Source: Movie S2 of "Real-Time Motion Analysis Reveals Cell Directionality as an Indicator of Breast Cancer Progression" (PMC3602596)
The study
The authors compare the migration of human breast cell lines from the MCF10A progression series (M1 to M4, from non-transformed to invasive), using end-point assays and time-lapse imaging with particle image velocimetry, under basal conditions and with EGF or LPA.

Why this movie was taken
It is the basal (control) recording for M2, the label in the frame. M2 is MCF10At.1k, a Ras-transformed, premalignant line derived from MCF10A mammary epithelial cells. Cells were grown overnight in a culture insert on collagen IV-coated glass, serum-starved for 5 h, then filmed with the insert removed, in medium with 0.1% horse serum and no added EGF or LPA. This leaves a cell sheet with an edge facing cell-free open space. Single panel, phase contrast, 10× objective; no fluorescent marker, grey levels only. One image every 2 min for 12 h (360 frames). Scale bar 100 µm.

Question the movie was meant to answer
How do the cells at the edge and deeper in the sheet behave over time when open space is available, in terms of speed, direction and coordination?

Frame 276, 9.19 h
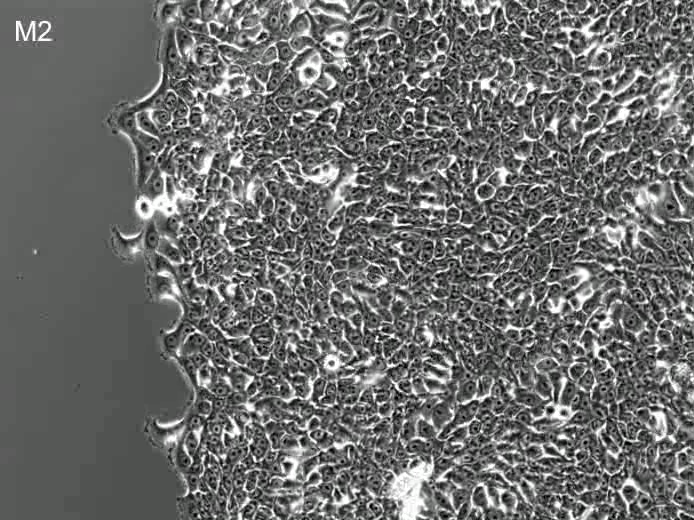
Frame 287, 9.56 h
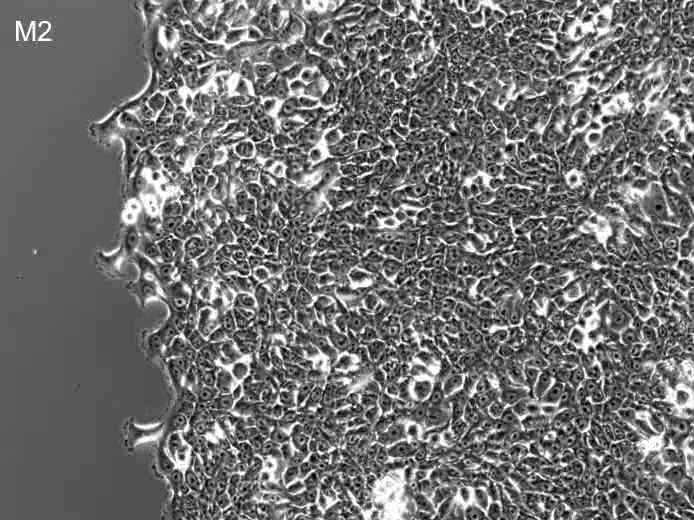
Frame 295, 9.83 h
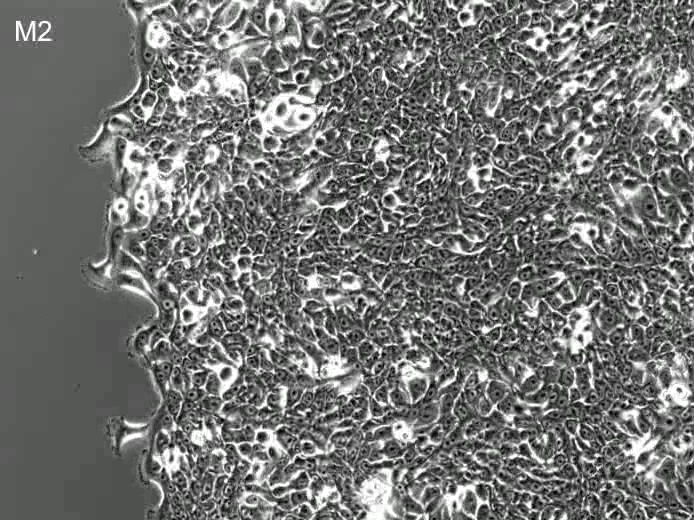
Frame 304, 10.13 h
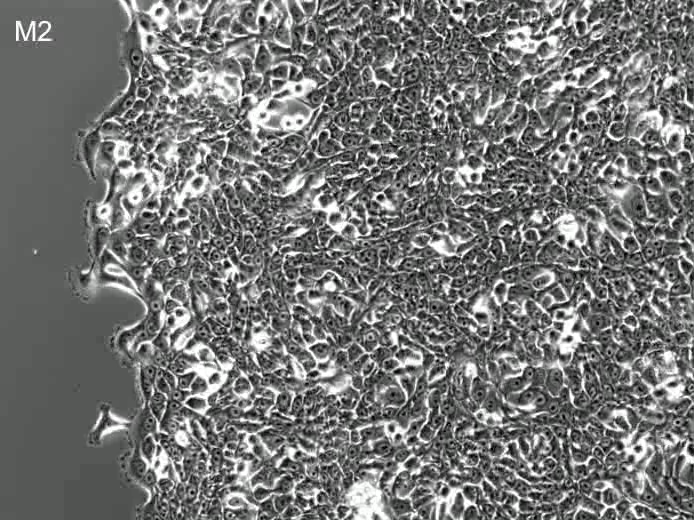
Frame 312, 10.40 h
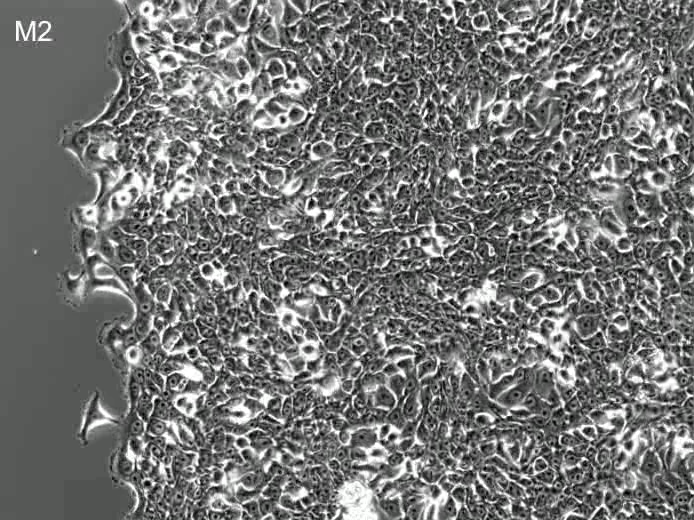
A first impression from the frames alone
The notch of dividing cells becomes the leading lobe. Seen: at 9.2-9.8 h the middle notch lies behind the upper leader and holds several rounded cells and doublets. By about 11.6-11.7 h this stretch has become a broad lobe of flat, spread cells ahead of the upper lobe, whose own leader rounded and became a doublet near 11 h. Inference: leadership is transferable. Daughters re-spreading from a crowded notch could supply new protrusive edge, while mitosis of an existing leader costs its lobe its lead.

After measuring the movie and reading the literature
Edge lead changes; division as cause remains unproven
In one breast-cell sheet, a stretch of edge stalled while a cell there rounded and divided, then sped up and passed the slower lobe above, but only 3 of 7 edge divisions were followed by such a gain, so division is not shown to create new leaders.

What is not shown comes first. The movie has no nuclear marker or mitotic block, there is no second M2 control movie, and the expected speed-up after edge division appears in only 3 of 7 usable events. A causal role for division is therefore untested locally.

The visible exchange is real, once. The upper tip led the stretch with the dividing cell by 45-50 µm at frames 275-293, by 5 µm at 317, and lay 12 µm behind at 323-329. The later lobe is broad and flat. At 341 the daughters' rows only tie with the upper tip; the furthest point belongs to an oval neighbour present since at least frame 262, with no division seen.

Followed by eye, one daughter spread at 292-298, while its probable sister stayed round until about 329 and then flattened. Two edge cells of the lobe are thus probably daughters. They contribute edge, but the stretch had already overtaken the upper tip while the second was still round.

The middle stretch moved at about 1.6 µm/min before rounding, fell to 0.33 during it and reached 1.71 just after division, then the fastest of eight stretches. That is stall and return. It favours a mitotic lag, and it also leaves room for the first reader's idea. Whether the stretch gained new ground depends on the reference: against the far bottom rows it did not, against the rows above its lead rose from 39 to 88 µm.

The second half of the idea is weaker. Of the 62 µm tip change, 45 µm came before the upper leader rounded. Its lobe shows no clear speed step at mitosis and lost no lead against the rows above, although it lost several µm against the rows below.

Across seven edge divisions (four here, one M4, two M4+LPA) local lead fell up to division in seven of seven, by 2-25 µm, but only three of those falls were unusual for matched places and times, and rounding itself retracts the lamella. Gains afterwards were -11 to +13 µm, none unusual. The full swap was absent from the other four movies, where only three usable divisions occurred.

The source paper reports that blocking proliferation does not reduce M2 displacement; the figures viewed average over lobes. The nearest opened result is a neural crest leader whose distal daughter keeps the lead. What remains new is small: variable recovery of one margin stretch after an edge division.

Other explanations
(a) Daughters create the new leading lobe (first reader), about 25%. For: the middle stretch was the fastest of 8 in the 32 min after division (1.71 µm/min); daughters hold two edge places; the second spreads at 330-332 as the lobe rounds out. Against: gain after division in 3 of 7 events (-5, -2, +12, -6, -11, +13, +3 µm; percentiles 25-90, none in the top 5%); the middle event itself is only at the 80th percentile; 1.71 about equals its speed before rounding; the stretch passed the upper tip by 323 with the bright daughter still round; the oval cell is furthest forward.
(b) Mitosis of the upper leader costs its lobe the lead, about 10%. For: its lobe is slowest of the middle and upper stretches at 317-329 (0.78 µm/min), and its lead over the below rows fell from 54 (311) to 45-48 µm (323-335). Against: 45 of 62 µm of tip gap had gone before rounding; against the rows above its lead did not fall (62 at 287, 59 at 317, 60 at 329, 66 at 341). One event. Slowing before visible rounding cannot be excluded.
(c) Pull from the wing-like leader below, about 7%. It led the middle at 276-324 and came free by about 336, yet the oval rows kept 1.43 µm/min. Forces not measurable.
(d) Drift, border or segmentation artefact, about 3%: the exchange is visible by eye and in a reference-free gap.

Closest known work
Nearest opened: PMC9214262 (passages). In zebrafish trunk neural crest the leader divides and its distal daughter keeps the lead. Same: front position kept through division by a daughter. Differs: single-file chain in vivo, asymmetric division, established leader rather than a lagging stretch of sheet.
PMC6110746 (passages): followers mechanically select leaders at an epithelial margin; a non-division route to new leaders.
PMC9091983 (passages): commentary, p53/p21 and CDK inhibition promote leader behaviour; no leader mitosis followed.
PMC9604284 (passages): leader and follower tracking; nothing on division in the passages.
PMC6131553 (opening only, not opened): keratinocyte sheet migration and asymmetric division without wound edges.
PMC3602596 (source): displacement independent of proliferation on average.
Left as new: only a small, unproven local description, stall during edge mitosis followed by variable recovery. The search covered open PMC titles and abstracts only.

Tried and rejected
My first draft said that the upper lobe had lost 36 of 44 µm before its leader rounded and that the middle stretch only recovered its earlier lead. Both hold against the bottom rows only; against the rows above, the upper lobe lost almost nothing and the middle more than doubled its lead. Those claims are withdrawn and replaced by the reference-free gap.
The first edge-mitosis detector returned nothing. The faster one found the middle and upper cases but missed dimmer main events at about 103 and 175, added by eye, so the count is not complete. The frame-245 site was left out because no clear division was seen. M1 and M3 candidates were crawling or rounded isolated cells or debris. One M4 event (291) was dropped for a 100 µm segmentation jump. The post-division window of the upper leader is only 9 frames, because the margin leaves the image. Changing the reference altered event values (post-division gains of 9 µm or more: 3 of 7 in a check, 2 of 7).
Low-row speeds at 329-341 (3.97) are contaminated by the detached cell. Band percentiles in a check failed on missing values. Splicing was not formally tested, because the threshold in a check was uninformative; sampled sequences look continuous. Lineages are by eye, without a nuclear marker.

